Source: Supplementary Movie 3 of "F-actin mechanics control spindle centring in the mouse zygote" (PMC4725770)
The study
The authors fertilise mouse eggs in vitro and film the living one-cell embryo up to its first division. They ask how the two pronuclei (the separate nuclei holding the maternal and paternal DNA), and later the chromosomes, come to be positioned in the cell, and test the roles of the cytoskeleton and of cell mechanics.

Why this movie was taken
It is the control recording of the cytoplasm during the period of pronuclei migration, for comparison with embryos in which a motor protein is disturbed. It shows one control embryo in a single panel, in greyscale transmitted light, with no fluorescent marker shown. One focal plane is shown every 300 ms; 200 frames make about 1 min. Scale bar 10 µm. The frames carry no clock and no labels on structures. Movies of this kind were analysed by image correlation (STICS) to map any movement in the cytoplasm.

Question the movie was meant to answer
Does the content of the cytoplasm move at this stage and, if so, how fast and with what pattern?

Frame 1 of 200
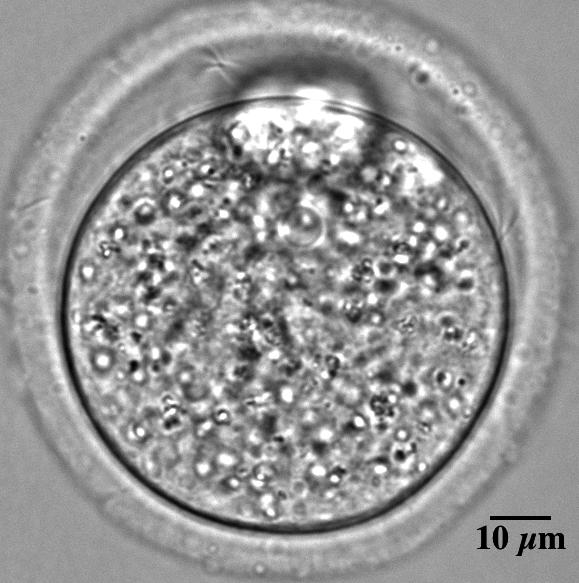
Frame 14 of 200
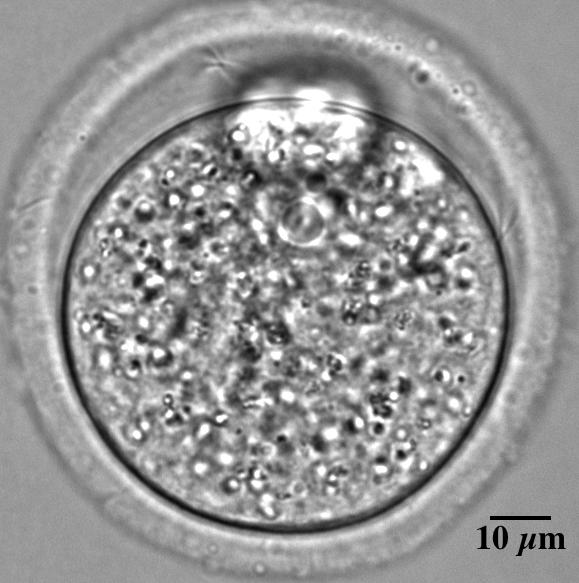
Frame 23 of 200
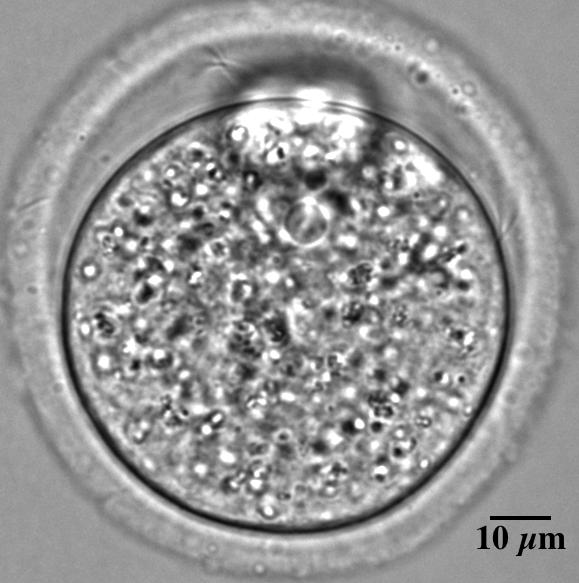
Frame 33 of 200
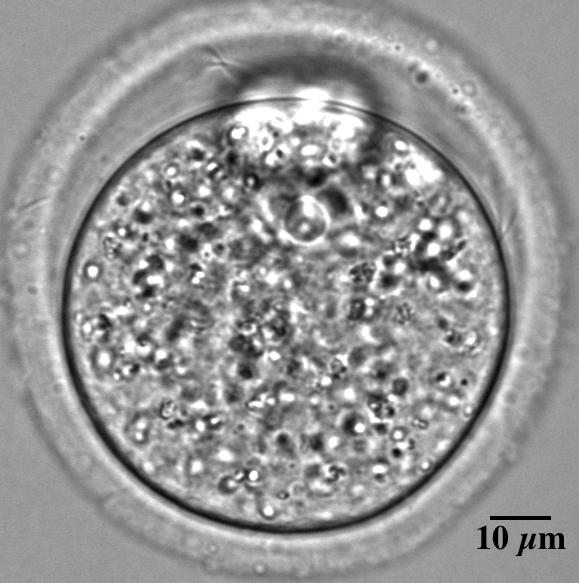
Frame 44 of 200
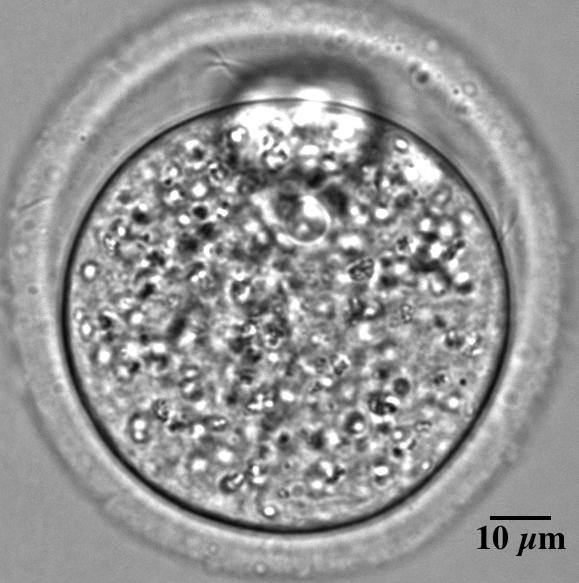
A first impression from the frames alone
A quieter outer shell of cytoplasm, with some granules almost fixed for a minute. Frames: the notes' measurements give about a quarter less movement for granules 3-8 µm from the cortex (0.21 against 0.27-0.29 µm in 3 s). A bright granule beside the left cortex and one near the cortex opposite the polar body stay in focus at nearly the same place all minute, while central clusters repeatedly change focus. Known: the cortical actin layer is dense and can tether organelles. Inference: agitation may be graded with depth. In work on oocytes, an activity gradient has been proposed to centre large objects, so the same could help position pronuclei.

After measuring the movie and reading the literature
Granules jostle less just under the egg surface
In the one control mouse embryo filmed this way, granules 3-5 µm under the cell surface move about a quarter less than deeper ones, and the one embryo with its Myosin-Vb motor blocked shows no clear difference.

What is missing comes first. There is one control embryo in transmitted light, one focal plane and no second control movie, so the finding cannot be repeated here, and nothing supplied tests its cause.

In that embryo the quiet rim is seen. I tracked bright and dark granules through frames 1-197 and measured depth from a circle fitted to the cell edge. Granules 3-5 µm deep move 24% less than those deeper than 8 µm; the reader's 3-8 µm band moves 15% less. The drop appears in both halves of the movie, in six of six sectors outside the polar-body region and in four of four contrast classes. Bright granules near the rim also stay in focus longer, 7.3 s against about 3 s. Dark granules at 1-3 µm are an exception.

The two named granules are not fixed. They lie 3.2 and 3.4 µm deep and wander 0.8 and 1.3 µm; some interior granules are as quiet.

Motion rises over the first 9-10 µm, peaks at 8-20 µm, then falls by 9% towards the centre. This is a thin shell, not a gradient to the centre. At 3-5 µm in-and-out motion is cut more than along-edge motion, clearly at 0.9 s but with overlapping intervals at 3 s, and not at all at 5-8 µm.

A clear quiet rim appears in none of five other movies, and only one of these is a matched test. In the Myosin-Vb-tail embryo, motion is several times smaller and the rim ratio is 0.91 [0.79,1.06] and 1.02 [0.87,1.22]. The first interval nearly reaches the control's 0.76, and depth is less certain in that embryo. Early beads show no quiet rim, but a mask hides their cortex.

My best reading, about 45%, is that active stirring, correlated over a few µm, is damped beside a surface it cannot cross. This is inferred. Tethering in subcortical actin and optical blur remain open.

The centring idea is not supported. In the oocyte model, vesicles are more persistent near the cortex and push objects inwards (PMC7054987), the opposite sign. The source paper reports actin foci of uniform speed, denser nearer the cortex, but its bins stop at 30 µm from the centre, short of this shell, and granule motion need not report foci.

The paper's Fig. 2b already looks slower at the rim, without comment, and its maps avoided the cortex. What is left as new is a depth profile in one zygote. The test is the same profile in the authors' eleven controls and thirteen Myosin-Vb-tail embryos.

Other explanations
1. Tethering or entanglement in subcortical actin (25%). For: tangential motion is also reduced (0.032 vs about 0.05 µm² at 0.9 s); longer focus life; 5-8 µm slowing is isotropic. Against: named granules wander 0.8-1.3 µm; no separate fixed class (per-track 5th-95th percentile 0.13-0.27 at 2-5 µm, n=26, vs 0.20-0.33 at 8-16 µm, n=115); UtrCH signal at 3-8 µm is not raised in another embryo. Untested by perturbation.
2. Optics (20%): more cell above and below the interior inflates apparent motion and shortens focus life; the dark rim pins positions. For: static share of image variance 0.83 at 1.5-3 µm; texture decorrelation separates clearly only within 5 µm (lag-10 0.79 at 3-5, 0.74 at 5-8, about 0.70-0.73 inside); track lifetime would respond to this. Against: motion falls again at 20-37 µm, where the cell is thickest; contrast matching; no rim effect in 1 Vb-tail embryo. Blur that scales with neighbour motion is not excluded.
3. Different granule type or size (5%): contrast matched, true size not measured.
4. Mislinking (3%): same pipeline gives 0.06 µm in Vb-tail at similar granule density.
5. Drift or realignment (2%): removing rigid motion changes nothing.

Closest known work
PMC4725770 (source; opened, passages): same experiment and Myosin-Vb dependence of flow; Fig. 2b hints at a slow rim; no depth profile. PMC7054987 (opened, passages), nearest other paper: mouse prophase I oocytes, vesicle persistence falling with distance from the cortex centres large objects. Same theme of depth-dependent activity; differs in stage, in object (vesicle persistence, not granule displacement) and in sign. Left as new: only the measured few-µm quiet shell of granules in one zygote. Not opened, title and opening only: PMC5688094 (Drosophila oocyte motion and actin mesh), PMC9424315 (forces stirring mouse oocytes), PMC7067800 (mobility near a solid wall). No title or opening in 5 searches reported such a shell.

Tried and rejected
Drift and realignment (15, 20); repeated frames (1); contrast class (24); bright versus dark (18); single sector (20); half-movie instability (36); a separate fixed class (36); a centre-ward gradient, rejected by the mid-depth peak (36); actin-mesh turnover, no clear depth trend, and the authors' denoising may affect it (25); bead movies as repeats, mask hides the cortex (23, 37). A check looked for the named granules at wrong coordinates; a check replaces it. A check returned nothing. Corrected from my first draft: the Vb-tail slope is not 20 times lower at every depth, and the paper's foci bins do not reach the shell, so I drop the claim that foci density and granule motion are decoupled there. Not run: track lifetime by depth in the Vb-tail embryo.

